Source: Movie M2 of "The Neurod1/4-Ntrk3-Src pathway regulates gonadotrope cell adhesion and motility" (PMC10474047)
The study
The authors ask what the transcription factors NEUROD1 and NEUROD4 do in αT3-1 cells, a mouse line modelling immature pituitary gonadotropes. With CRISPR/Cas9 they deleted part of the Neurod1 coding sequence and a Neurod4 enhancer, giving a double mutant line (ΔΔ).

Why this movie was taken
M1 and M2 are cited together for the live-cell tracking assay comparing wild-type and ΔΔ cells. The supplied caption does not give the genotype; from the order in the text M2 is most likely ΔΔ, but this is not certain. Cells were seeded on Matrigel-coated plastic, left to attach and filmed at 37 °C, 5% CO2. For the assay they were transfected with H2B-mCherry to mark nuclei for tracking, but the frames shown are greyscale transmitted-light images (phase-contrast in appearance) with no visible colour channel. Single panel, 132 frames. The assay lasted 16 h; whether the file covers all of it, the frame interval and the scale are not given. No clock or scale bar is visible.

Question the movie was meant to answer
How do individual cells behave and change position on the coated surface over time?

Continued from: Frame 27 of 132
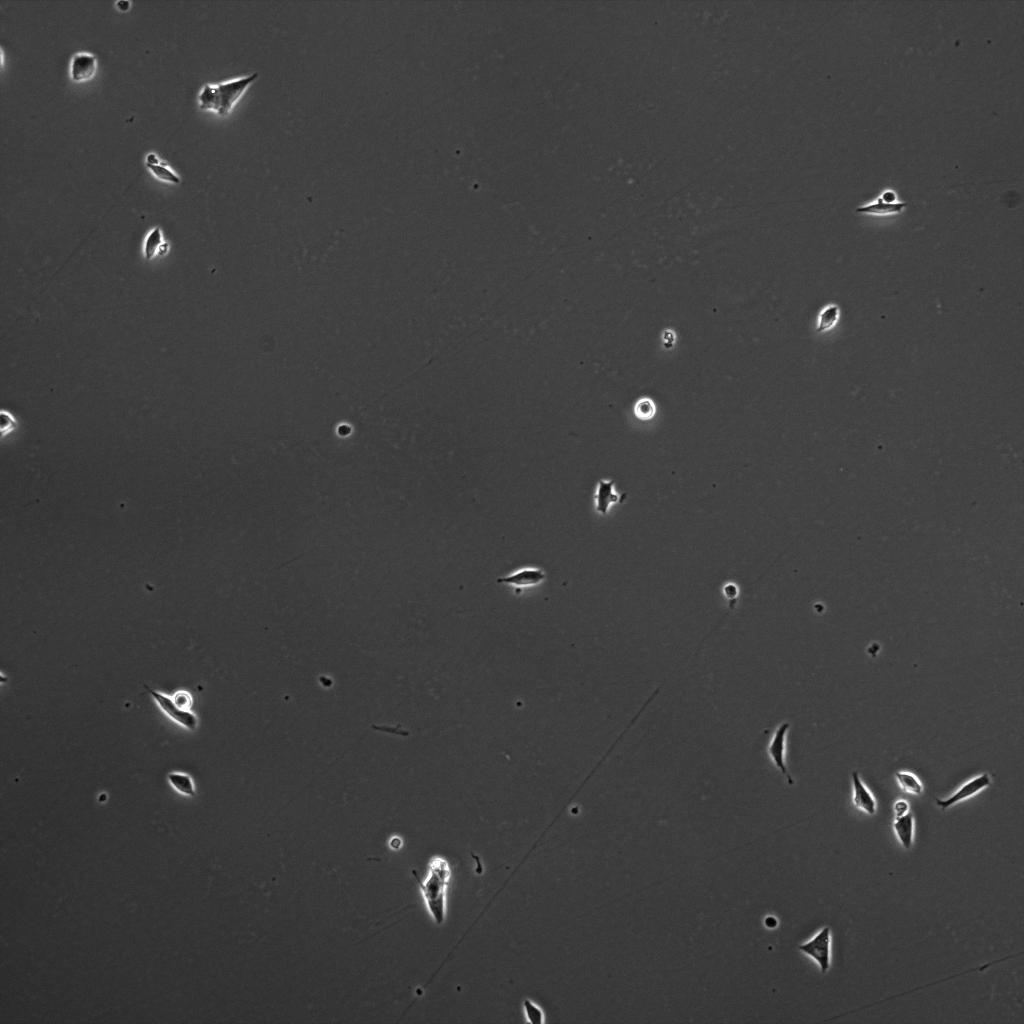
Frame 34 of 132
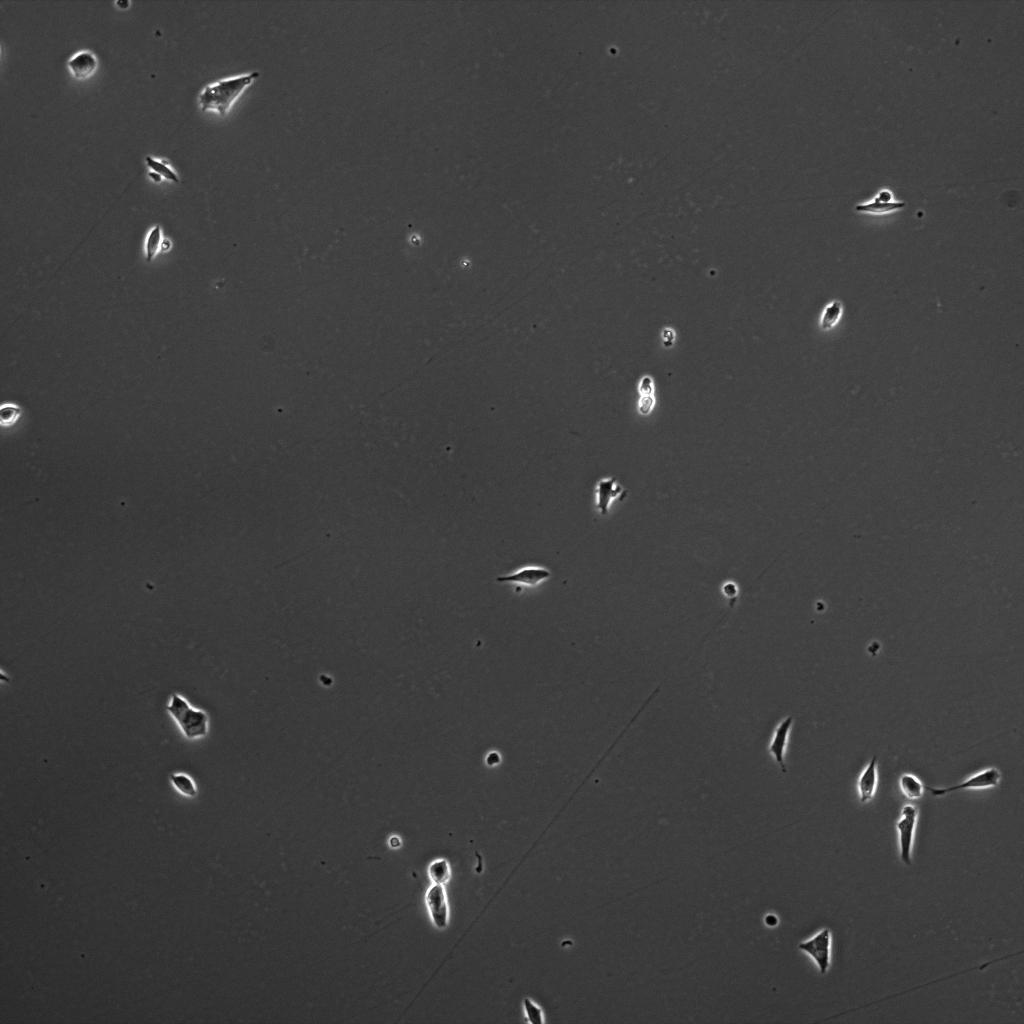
The rounded cell above centre starts to cleave: after nine frames as a still, phase-bright ball it becomes, within one frame, two similar lobes joined at a narrow waist, each smaller than the ball. Spindle assembly probably occupied the static phase, and after anaphase an actomyosin ring pinched the cell quickly. If the file spans the full 16 h, the rounding lasted about 65 minutes, plausible for mammalian mitosis. The lobes are still joined, so division is not yet complete.

The left-edge cell withdraws its long process and broadens, while the round body on its flank gradually flattens against it. That body is therefore probably a living cell spreading, though whether it is a sister is unknown. In the bottom group, the phase-bright ball that has sat on the upper end of a spread cell since the start finally flattens into a compact cell meeting a longer one at a waist, so that ball was an attached cell slow to spread.

In the lower-right group, the former star, now a spindle, shifts its body outward while its thin tail stays near the compact neighbour, as expected when rear adhesion release lags. Most isolated cells barely travel.

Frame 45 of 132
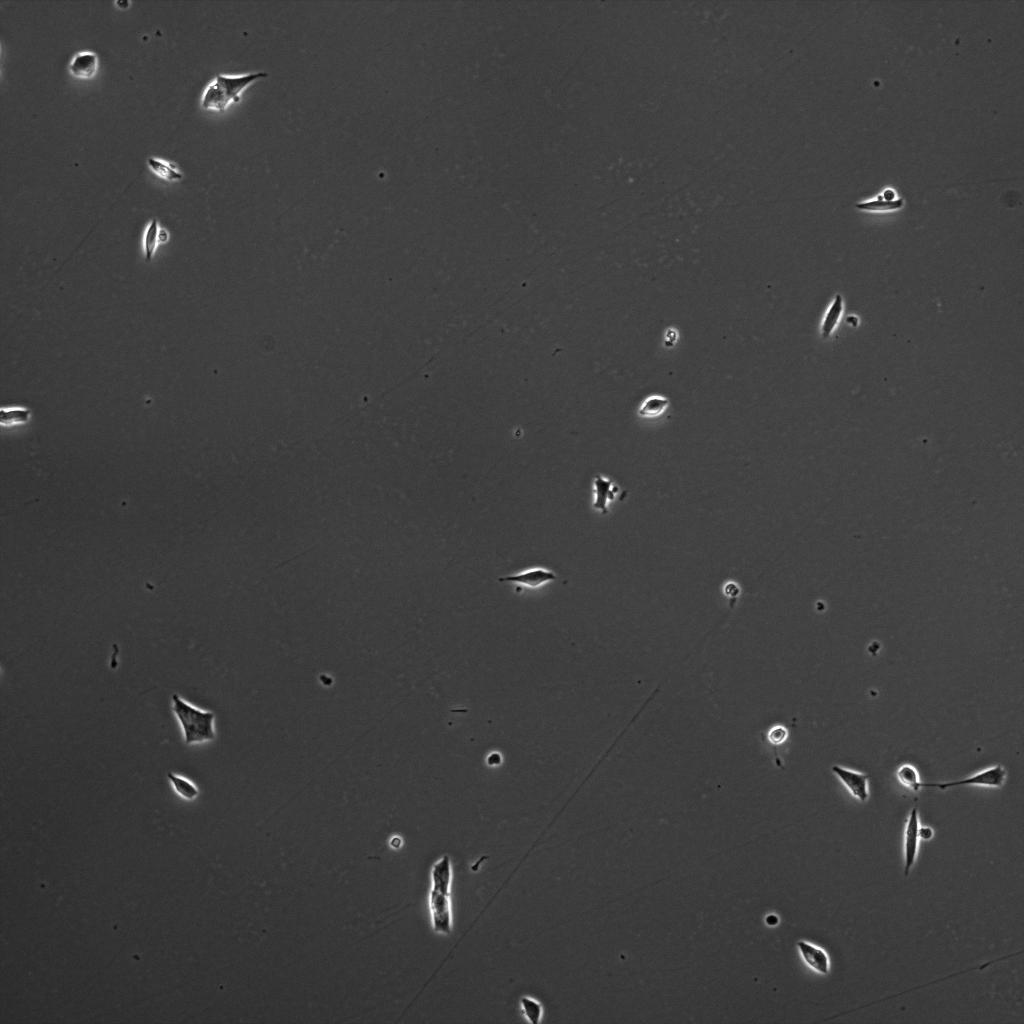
The cell above centre does not complete its division: the waist opens over the next two or three frames, the two lobes merge into a peanut shape and then one phase-bright ball, and this lengthens into a small spindle. The merged ball covers almost the same area as the ball before cleavage, so a daughter has probably not floated away. Furrow regression fits best and would leave a binucleate cell, as in other cells where cytokinesis fails this way [PMC5412395]; a daughter hidden beneath its sister remains possible without a nuclear signal.

A spindle in the lower-right group now rounds up. It shortens first, then draws its body toward its upper end, leaving a thin strand to a small foot near its old lower tip. Mitotic entry or loss of adhesion both fit. Its neighbour gains a third corner, then becomes elongated toward it, turning its long axis with little net travel, probably by replacing old adhesions with new ones.

In the bottom group, the newly spread compact cell flattens into line with its partner, and the left-edge cell's notched outline becomes a concave star, consistent with renewed spreading under tension. The triangular cell nearest the lower-right corner loses its corners and becomes a short spindle, so shape change still dominates migration.

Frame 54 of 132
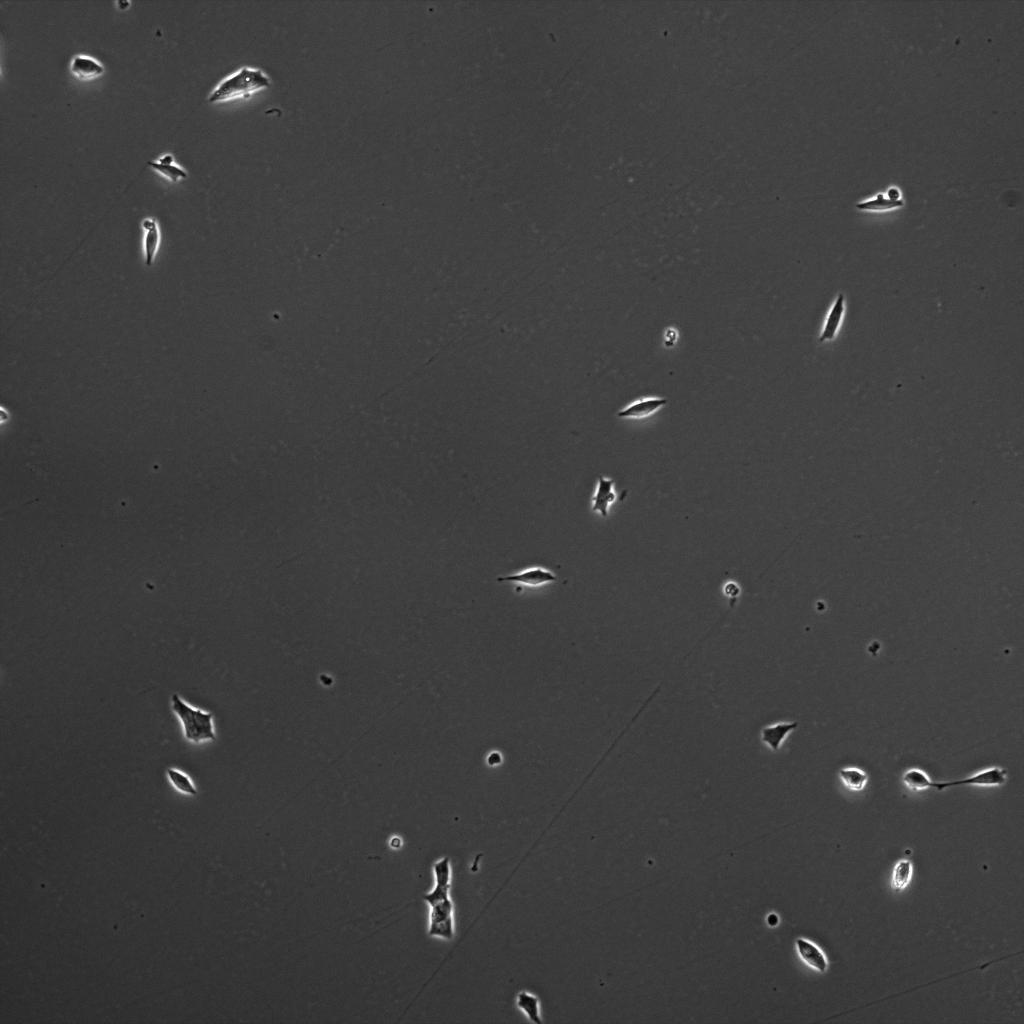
The lower-right rounded spindle was only a temporary loss of adhesion: it respreads undivided within about three frames. It lengthens and becomes triangular, first reaching toward its old foot and later losing that tail, so remaining contacts probably guided re-attachment. As it flattens, the neighbouring triangle draws in its corners and becomes compact and phase-bright. The spindle carrying a round body also shortens. Its upper end retracts well beyond its lower end, so the cell shifts about half a length before becoming a bright oval. Its passenger first crosses from one flank to the other, perhaps by surface flow or rolling of the cell body.

The cell above centre flattens into one spindle with no second body beside or over it. A hidden daughter is now unlikely, so regression of its furrow into a single, probably binucleate cell remains the best reading.

The large upper-left cell shifts its bulk into its former narrow arm and leaves a taper behind, probably a reversal of front and rear. Adhesion turnover thus moves some cells, but most still travel little.

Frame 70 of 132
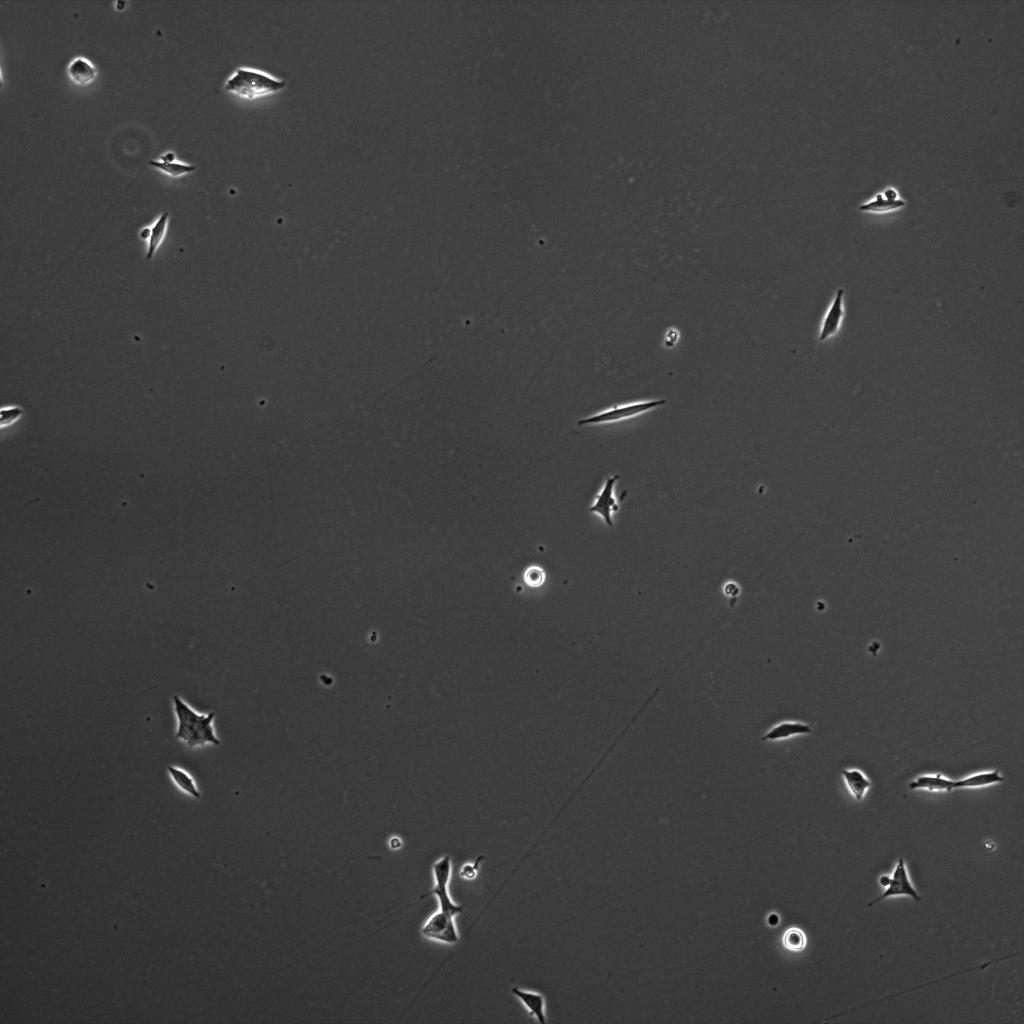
Two more spindles pull off most of their contacts and become complete, very phase-bright balls without visible processes. The one nearest the bottom of the lower-right group rounds first and stays round for several frames; the one near the middle follows only at the end. Their full rounding makes both good mitotic candidates, but neither has divided.

By contrast, both cells that had become compact earlier in the lower-right group respread undivided. The one carrying a round body grows a long lower arm, then replaces it with a broad three-cornered base, probably as new adhesions take the load, and its passenger again changes flank. In the linked pair, the left cell flattens along its partner's process while the partner shortens that process, so their contact persists.

The spindle above centre, the cell whose furrow regressed, nearly doubles its length from one end while the other stays fixed: protrusion without rear release gives little travel. It ends covering about a third more surface than before it rounded, as a cell that kept both halves could. The large upper-left cell withdraws its taper and advances modestly, supporting its reversal.

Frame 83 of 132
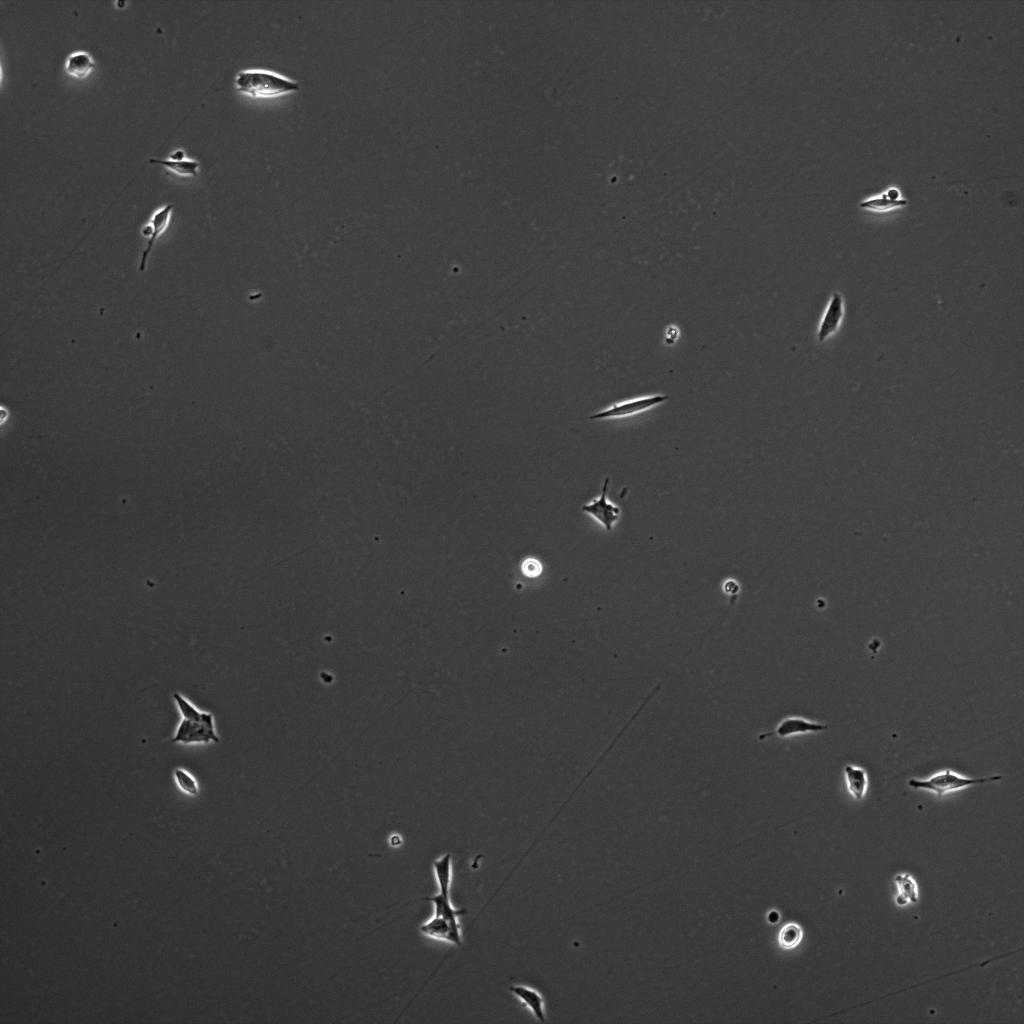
The middle rounded cell repeats the failed cleavage seen earlier above centre, at the same pace. It is a smooth ball for nine frames, then for one frame two equal joined lobes, then a single oval and finally round again. A small drifting cell touches it earlier in the interval and leaves, but the later lobes are a matched pair, each smaller than the ball, so chance overlap is unlikely. A furrow that forms and regresses fits best; daughters stacked on each other remain possible. The other rounded cell, near the bottom, becomes oval but does not divide.

The cell with the passenger pulls in its three corners, narrows to a spindle and ends as a lumpy, phase-bright body, probably as its adhesions fail under tension, though blebbing is possible.

The linked pair becomes one swollen body between two long processes, while the outer ends barely move. These were clearly two separate cells earlier, so one now lies over the other or they have fused.

The large upper-left cell moves its tapered and blunt ends forward together by about a fifth of its length, so front extension and rear release are coupled. The spindle above centre partly withdraws one end instead.

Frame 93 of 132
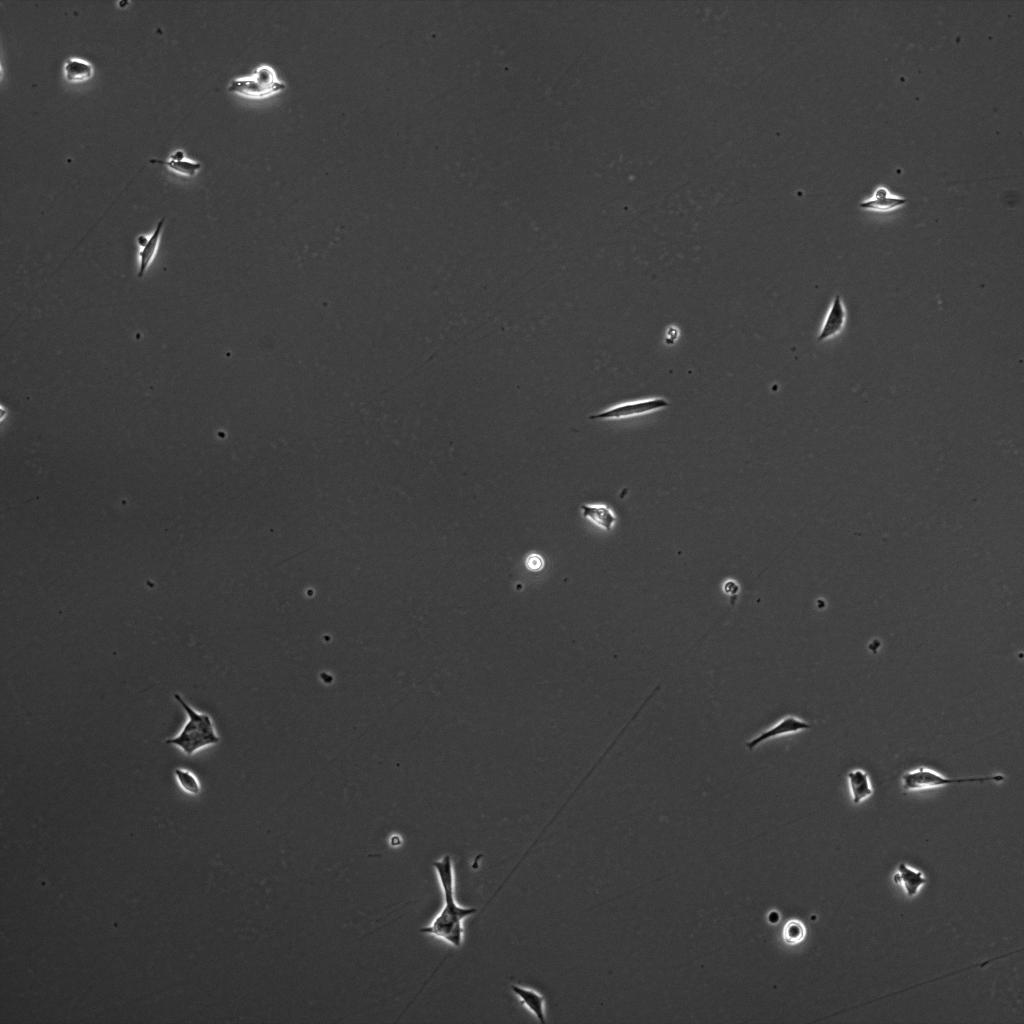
Several cells now travel by moving their body into a process that already grips the surface. The lower-right spindle thickens and extends its thin left arm while withdrawing the opposite tip, shifting about a fifth of its length. Beside it, the former linked pair moves as one unit: the body slides into its left process and stretches the other into a long tail ending in a foot. The two cells are now either fused or so fully overlapped that they share one front and one rear, with a rear adhesion resisting myosin pull.

The passenger-bearing cell regrows corners, so its contraction was reversible rather than death. The star near the middle abruptly loses its upper arm and compacts. In the large upper-left cell an internal boundary appears, and then a smooth sphere about as wide as the other rounded cells rises from it and stays. This is probably a second, overlapping cell rounding up, rather than a bleb.

The middle ball has not respread since its two-lobed frame. The ball near the bottom is still undivided; if the file spans 16 h it has been round for over three hours, which weakens the case for ordinary mitosis; mitotic delay or lost adhesion is possible.

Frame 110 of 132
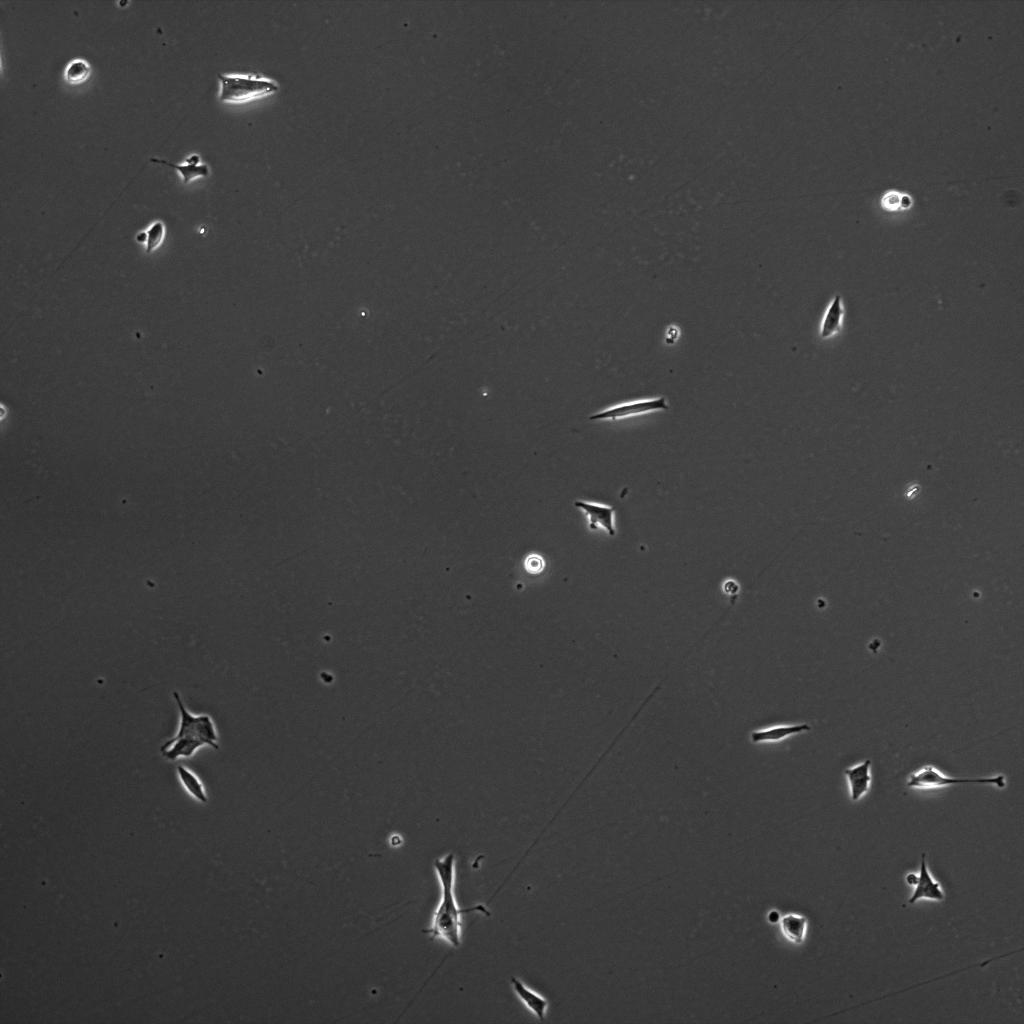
Two more rounded cells show the brief two-lobed stage nine frames after rounding. The sphere on the large upper-left cell becomes two round lobes for one frame, then flattens within two frames as the whole unit broadens its blunt end. The upper-right spindle rounds up abruptly, losing both pointed ends together, and later splits for one frame into two bright lobes beside its separate dark companion, then closes into one body again. The same timing in separate cells points to mitosis and an attempt at cytokinesis, with the furrow probably regressing in the upper-right cell; under the upper-left unit, daughters could be hidden. The companion moves around the freed cell, so weaker anchorage probably lets the pair rotate.

The rounded cell near the bottom regains its grip without dividing: it turns oval, then pushes out corners and flattens, with only its small dark companion beside it. Temporary loss of adhesion fits, although exit from a failed mitosis is possible. The middle rounded cell stays a ball.

The passenger-bearing lower-right cell and the middle star rebuild long arms. The tailed cell's foot flares while its body barely moves, so its rear still resists release and travel stalls.

